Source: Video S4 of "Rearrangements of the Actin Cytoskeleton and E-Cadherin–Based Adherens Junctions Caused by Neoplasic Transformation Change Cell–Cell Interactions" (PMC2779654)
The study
The authors compare cultured nontransformed rat liver epithelial cells (IAR-2) with transformed lines derived from them. They examine the actin cytoskeleton, E-cadherin-based junctions and how cells behave when they meet, using staining, live imaging and inhibition of Rho-family signalling.

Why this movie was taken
It is the nontransformed case, IAR-2 cells with no drug treatment, in the narrow-wound assay. A wound about 100 µm wide is scraped in a monolayer with a needle; after 3-4 h, when the wound starts to close, cells from the two opposing edges are filmed as they approach each other. The image is a single grey panel of transmitted light (differential interference contrast, 100× objective, 35°C); there is no fluorescent marker. Frames are 3 s apart for 20 min, with the time in minutes printed at top right. No scale bar is visible in the frames.

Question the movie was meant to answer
How do the edges of nontransformed cells behave over time when cells from opposite sides of a wound come together, both where they meet and along their free edges?

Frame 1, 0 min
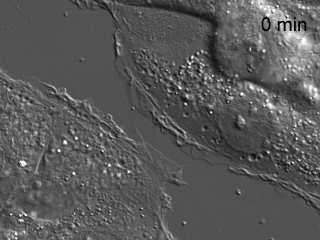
Two nontransformed IAR-2 epithelial cells face each other across the remaining strip of a wound, each presenting a free margin to the bare substrate. In such cells, Rac and Arp2/3 generally drive branched actin assembly that pushes out thin lamellipodia. Myosin II and a marginal actin bundle resist that advance, and parts of the edge that fail to adhere fold back as ruffles. When opposing edges touch, E-cadherin can engage and recruit catenins and actin, so the experiment asks whether protrusion then stops locally while the free edges stay active. DIC shows membrane relief and organelles but not actin or cadherin, so junction formation will have to be inferred from edge behaviour.

At present the cells are close but not clearly joined. Both margins carry raised, folded ridges, probably ruffles, and the upper cell extends very thin, scalloped lamellae beyond its ridge. The lower cell reaches into the narrowest part of the gap with a faint lamella, fine filopodium-like processes and a spiky projection; first contact is likeliest here, and the thinnest processes may already be touching. The upper cell's nucleus, with its prominent nucleolus, lies behind a vesicle-poor margin amid abundant granules, and a thicker neighbour borders it on the monolayer side. One frame cannot show which edges are advancing.

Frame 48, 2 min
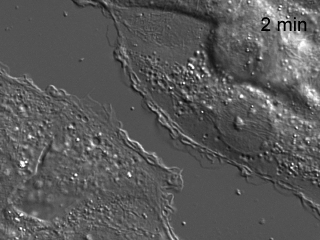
The two cells are still probing rather than joining: both free edges keep extending thin membrane and folding it back, with little net advance. The faint lamella that the lower cell had sent into the narrowest gap has given way to a continuous raised ridge within about a minute, and its spiky projection has become a broader, curled ruffle. Probably the actin-rich sheet failed to anchor through integrin adhesions, so retrograde flow and myosin tension lifted it back.

Farther along that margin, the lower cell now bears a tuft of fine filopodium-like processes, so protrusive sites shift along the edge. The upper cell remodels its ridges similarly and keeps thin, scalloped lamellae in front of them.

Bare substrate separates the cells throughout, so the possible earlier touching produced no lasting contact; any fleeting touch is unresolved. Granules in the upper cell rearrange, probably by cytoskeletal transport, though a focus shift could contribute.

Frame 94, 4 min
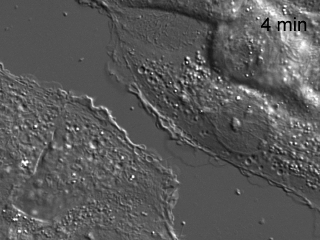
The cells still have not joined, and each is running cycles of extension and folding that begin to bring their thinnest membrane closer. Where the lower cell had its tuft of filopodium-like processes, it raised an upright flap, then spread a faint lamella into the gap. Within about half a minute, that sheet gave way to a long, continuous ridge. This repeat supports the idea of weakly anchored protrusion being swept back, probably by retrograde actin flow. The lower cell's curled ruffle has meanwhile subsided.

Near its junction with its neighbour, the upper cell spreads a flat lamella in front of its old ridge and keeps thin membrane there for about two minutes, although the outline keeps changing. The gain is modest, and the rim is already beginning to curl, so firm substrate adhesion cannot be assumed. Its central ruffles thickened, then collapsed to a narrower ridge, with a faint lamella now reaching toward the lower cell. The remaining gap there is very small, but contact is unproven.

Just behind the upper cell's margin a large, round vesicle appeared within about 6 s and then persisted. So sudden an arrival at full size beside a ruffling edge fits a macropinosome that has just sealed, though the sealing itself is not resolved.

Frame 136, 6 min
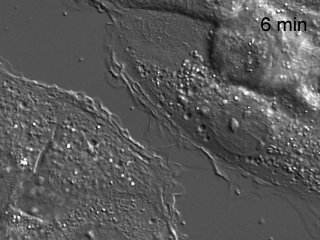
The upper cell is now closing most of the narrow gap with thin membrane. Over about two minutes it replaces its low ridges there with faint, angular lamellae bearing fine filopodium-like processes, and the lower cell meets them with small lamellae and spikes. In the last quarter of a minute the upper cell's lamella reaches the lower cell's ridge, so this is probably first contact, but DIC cannot show E-cadherin engagement, and both margins still protrude there.

Free edges stay active. Near its neighbour, the upper cell quickly folded its flat lamella into a ridge that later forked, though much of the advance held and new thin membrane surrounds it. On the other side of the narrow gap, it drew a ruffle into a tapered projection and spread a broad lamella beyond. The lower cell repeatedly pushed out small loops and folded them back.

Round vesicles appeared behind the upper cell's ruffling margin. At about 5 min a pair arose within one 3 s step, right against a ridge that was splitting; the two stayed side by side for nearly half a minute and then fused into one larger vesicle. Other small ones merged nearby, while the earlier large vesicle shrank. Birth beside a ruffle, fusion and shrinkage together strengthen the macropinosome reading, although the closure of the membrane cup is not resolved. Known macropinosomes often form where neighbouring ruffles collide [PMC8355319].

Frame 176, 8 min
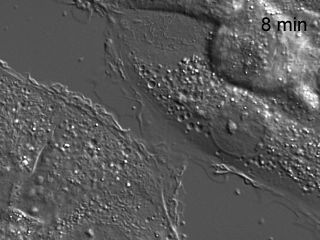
The two cells are now probably joined across the narrowest gap, after a short burst of protrusion where they met. For about the first minute and a half after touching, the lower cell did not quieten: it raised a thick, looped ridge against the arriving lamella, so first touch alone did not stop ruffling. Thin, flat membrane from the upper cell then spread to the lower cell's margin, leaving no clear bare substrate between them there. In the last half minute or so the ridge has broken up, and the margin lies flatter with only small folds. This delayed local quieting fits E-cadherin engagement gradually curbing protrusion and remodelling marginal actin, but simple overlap of the two lamellae could look similar, and small fibrous folds still persist in the zone.

Both cells keep their free edges active right beside the contact. The upper cell lost its tapered projection, then raised a forked ruffle nearby within the last minute. On the other side it spread a broad lamella, which has since partly broken into ridges and fine processes. The lower cell still ruffles along both flanks. More round vesicles now lie behind the upper cell's margin, compatible with continuing macropinocytosis, though a slight focus shift may exaggerate the increase.

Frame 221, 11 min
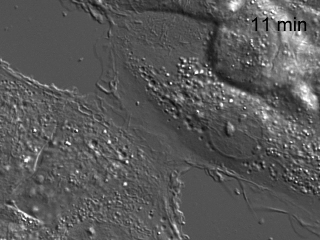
The two cells are now zipping together: their contact has roughly doubled in length, almost entirely in one direction, toward the side where the upper cell borders its neighbour. There the upper cell pushed thin lamella across the tapering gap by about 9 min. As it met the lower cell, that cell's long marginal ridge flattened progressively outward from the first contact, leaving only faint residual folds. This orderly spread strengthens the case for adhesion-linked suppression of ruffling, probably through E-cadherin engagement with local Rac and Rho changes, though lamellar overlap remains possible.

At the other end the corner of the gap barely moved, so closure is asymmetric. Both cells remain active at their free margins. At the advancing corner, the upper cell gathered a thick forked ridge, then spread new thin lamella beyond it. On the opposite flank its ruffle flattened and long, fine processes and folds extended over bare substrate, while the lower cell still ruffles.

The upper cell's round vesicles are smaller or fewer, consistent with macropinosome shrinkage, although focus may contribute.

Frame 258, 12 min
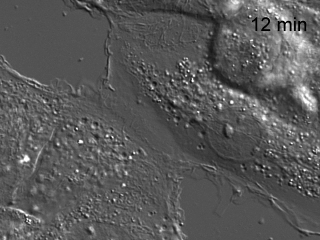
The two cells are consolidating the contact they zipped up earlier, and ruffling inside it has nearly stopped. The lower cell's last marginal folds there faded over roughly the first minute and a half and did not return, and the fine streaks that had drifted inward across the upper cell's side of the contact have come to rest. Such quiet is what E-cadherin-linked suppression of protrusion and of retrograde flow predicts. It fits poorly with a passing lull.

The zone is smooth but not featureless. A faint, jagged contour runs in pieces along its middle, and at first a second, softer contour ran roughly parallel to it on the upper cell's side. The strip between them may be where the two lamellae overlapped. The softer contour fades by the end while the jagged one stays in place, so any overlap is probably narrowing to one border.

Beside this zone, both free edges keep cycling. Near its neighbour, the upper cell drew in the thin lamella beyond its forked ridge and narrowed that margin to a slim, fairly straight ridge, perhaps under actomyosin tension. The lower cell then put out small scalloped lamellae next to the corner, where thin membrane nudged the contact slightly outward.

The opposite corner still hardly moves. There the upper cell folded much of its broad lamella into a long ridge while extending new fine processes, so activity persists right up to the contact's ends.

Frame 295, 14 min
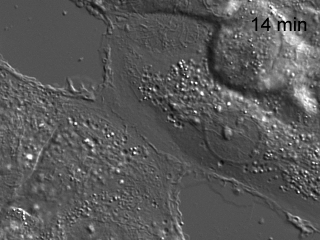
The two cells are resolving their smooth contact into a defined border. Between about 13 and 14 min, the faint, broken contour inside the contact darkens and joins up into a fine, slightly jagged line along much of its length, and it leads toward the upper cell's free margin on the side away from its neighbour. The line keeps the position of the earlier fragments, so it is an existing boundary being sharpened, not a new structure. This could be a maturing junction, with cadherin-linked actin gathering the membranes. Along its middle, however, the line has the same relief as the upper cell's free lamella edge, so it could also be that edge lying over the lower cell; a slight focus change may help sharpen it. No large ruffles return there, so suppression of protrusion persists while the contact's ends barely move.

Free edges remain restless. Near the corner toward the neighbour, the lower cell folded its scalloped lamellae into a ridge within about a minute, then raised spiky ruffles from it. The upper cell's slim ridge there broke up as thin membrane spread beyond it, so any tension did not halt protrusion. On the opposite flank, the upper cell lost its long processes, straightened its margin, spread a faint lamella beyond and gathered a thick ruffle farther along.

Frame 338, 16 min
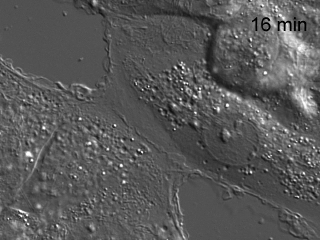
The two cells are keeping their contact quiet while its border becomes better defined. The fine, jagged line now runs almost continuously through the smooth zone, and it has held its place since about 11 min, which argues against a brief focus shift. Its relief is not uniform: along the middle it looks like the upper cell's free edge, but toward the corner away from the neighbour it reverses and looks like the lower cell's. One cell's edge lying over the other along the whole line would not give that, so the two margins more probably meet, with small local overlaps. This fits E-cadherin and actin gathering into a junction. In related IAR-20 epithelial cells, stable contacts appear in DIC as a thin scar, whereas overlapping lamellae appear when contacts are destabilised [PMC7140442]. No sizeable ruffles return within the zone.

At the corner toward the neighbour, the lower cell's spikes curled within about a minute into a compact, looped ruffle, and thin membrane there carried the contact slightly outward. Small scalloped lamellae reappeared along its adjoining free margin.

At the opposite corner, which barely advances, the margins of the two cells now meet in a smoother, arched ridge, perhaps reflecting shared marginal tension. Just beyond it, the upper cell's thin lamella collapsed, its edge was drawn out into a single long, thin process over bare substrate, and this folded back into a small loop. Farther along, its thick ruffle flattened into a broad, rumpled sheet. Protrusion is therefore being suppressed locally, not throughout each cell.

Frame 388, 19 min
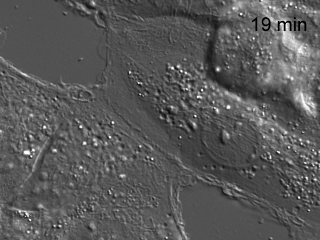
The two cells are tightening their shared border. Over the first minute or two, the jagged line became a straighter, more continuous seam, its raggedness falling by roughly a third, and its looped stretch at the end away from the neighbour smoothed until the seam lined up with the upper cell's free marginal ridge. This fits actomyosin tension acting on membranes held by E-cadherin, perhaps through actin bundles linking junction and free edge. Tightening of one overlapping edge could also straighten it, so a mature junction is still unproven. Ruffling has not returned within the contact.

Neither corner moves much, but both stay active. At the corner away from the neighbour, small loops and upright folds appeared from about 17 min in the web of membrane just outside the seam's end, with a thin lamella beyond them.

Free margins keep cycling. Near its neighbour, the upper cell spreads faint lamella beyond its slim ridge. On its other flank, it threw thin loops and spikes over bare substrate around 18 min and folded them into a thicker ridge by 19 min, and this flank has gained ground steadily. The lower cell's looped ruffle persists as a flattened ring.

Fine striations cross the upper cell's nuclear region, as they did in the first minutes of the movie. They could be actin fibres over the nucleus, but they come and go with focus and need not be related to the contact.

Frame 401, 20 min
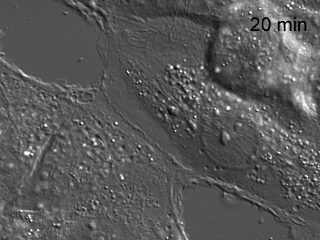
The two cells end the movie holding a quiet, defined border while their free edges keep remodelling. The seam has narrowed to a single fine line along much of its length, and no ruffles reappear in it. It is still slightly jagged, so any junctional tension is probably modest or uneven.

At the corner away from the neighbour, the upper cell's ridge no longer lines up with the seam. Over the last 20 s or so, the small folds in the web outside the seam's end drew together into a beaded arch that links the two free edges. The arch could mark tension shared between the two margins, but folds lining up during ordinary ruffling would look the same, a similar arch at this corner did not last, and DIC cannot show continuous actin bundles. Along that flank the upper cell's ruffle settled into a slimmer ridge with a small, faint lamella beyond it.

Near its neighbour, the upper cell keeps looped lamella over bare substrate, while the lower cell's flattened ring divides into smaller loops. The nuclear striations remain visible. Suppression of protrusion therefore remains local to the contact.

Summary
IAR-2 cells close the wound by probing with thin lamellae, then replacing probing with a stable border where they meet. At 0-5 min, both free margins extended membrane and folded it into ruffles with little net advance. This is probably Arp2/3-driven actin assembly working against weak adhesion and myosin tension. Between 6 and 7 min the upper cell's lamella reached the lower cell. Ruffling there did not stop at once: the lower cell raised a thick ridge for about a minute and a half before it broke up near 8 min. By 11 min the contact had roughly doubled in length, mostly toward the upper cell's neighbour, and the ridge had flattened in step. By 12 min the contact was almost still. A faint, jagged contour, present in pieces since about 11 min, joined into a line at 13-14 min, became nearly continuous by 16 min and straightened to a fine seam by 19-20 min. Free margins kept cycling throughout. E-cadherin engagement, curbing protrusion and reorganising marginal actin, is the likeliest explanation, but DIC shows neither molecule.

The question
The movie answers the behavioural question clearly for this pair, but the molecular one only partly. Opposing edges protrude until they meet and for a minute or two afterwards; ruffling then stops along the contact, which lengthens sideways and settles into a defined border. Image change in the middle of the contact, above background, fell about fivefold between 7-8 and 12 min, while the upper cell's free flank did not quieten. Free edges, even those adjoining the contact, keep extending and folding membrane. The 0 and 6 min frames show active edges before and around first contact; 8 and 11 min show the quietening, lengthening contact; 16 and 20 min show the seam beside active free margins. Overlapping lamellae could explain part of the early smoothness, but the seam's relief reverses along its length, so one edge lying over the other is unlikely to explain all of it. In a companion film of other IAR-2 cells, GFP-E-cadherin gathers into a line along a new contact within about 9 min, a comparable pace; in the film of transformed cells, lamellae keep moving at the contact. Junction composition, actin arrangement and generality across cell pairs cannot be judged from this movie.

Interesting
1. The contact zipped toward the upper cell's neighbour while its other corner stayed nearly still. From about 11 min the lower cell's flank just beside that corner stopped gaining ground although it kept ruffling, while the upper cell's flank went on advancing. A shared contractile bundle might hold the corner; arches linked the two free edges there near 16 and 20 min but were made of short-lived folds. The asymmetry is clear; the cause is a guess. Image labelled actin, myosin II and E-cadherin, then cut the corner by laser and measure recoil.

2. The upper cell's nucleus moved toward the contact between 0 and 20 min, while substrate debris stayed fixed. It moved at nearly the same rate before and after the cells touched, so contact did not visibly start or speed it; ordinary wound migration is the simpler reading. The movement is certain; a link to contact is not supported here. Track nuclei with and without contact, and with E-cadherin blocked.

3. Round vesicles appeared within seconds behind the upper cell's ruffling margin, at least one pair fused, and they became smaller or fewer after about 11 min, as the contact quieted. Reduced ruffling may reduce macropinocytosis. That they are macropinosomes is likely; the link to contact is weak, because focus changed and no cup was seen closing. Follow fluorescent dextran uptake before and after contact.

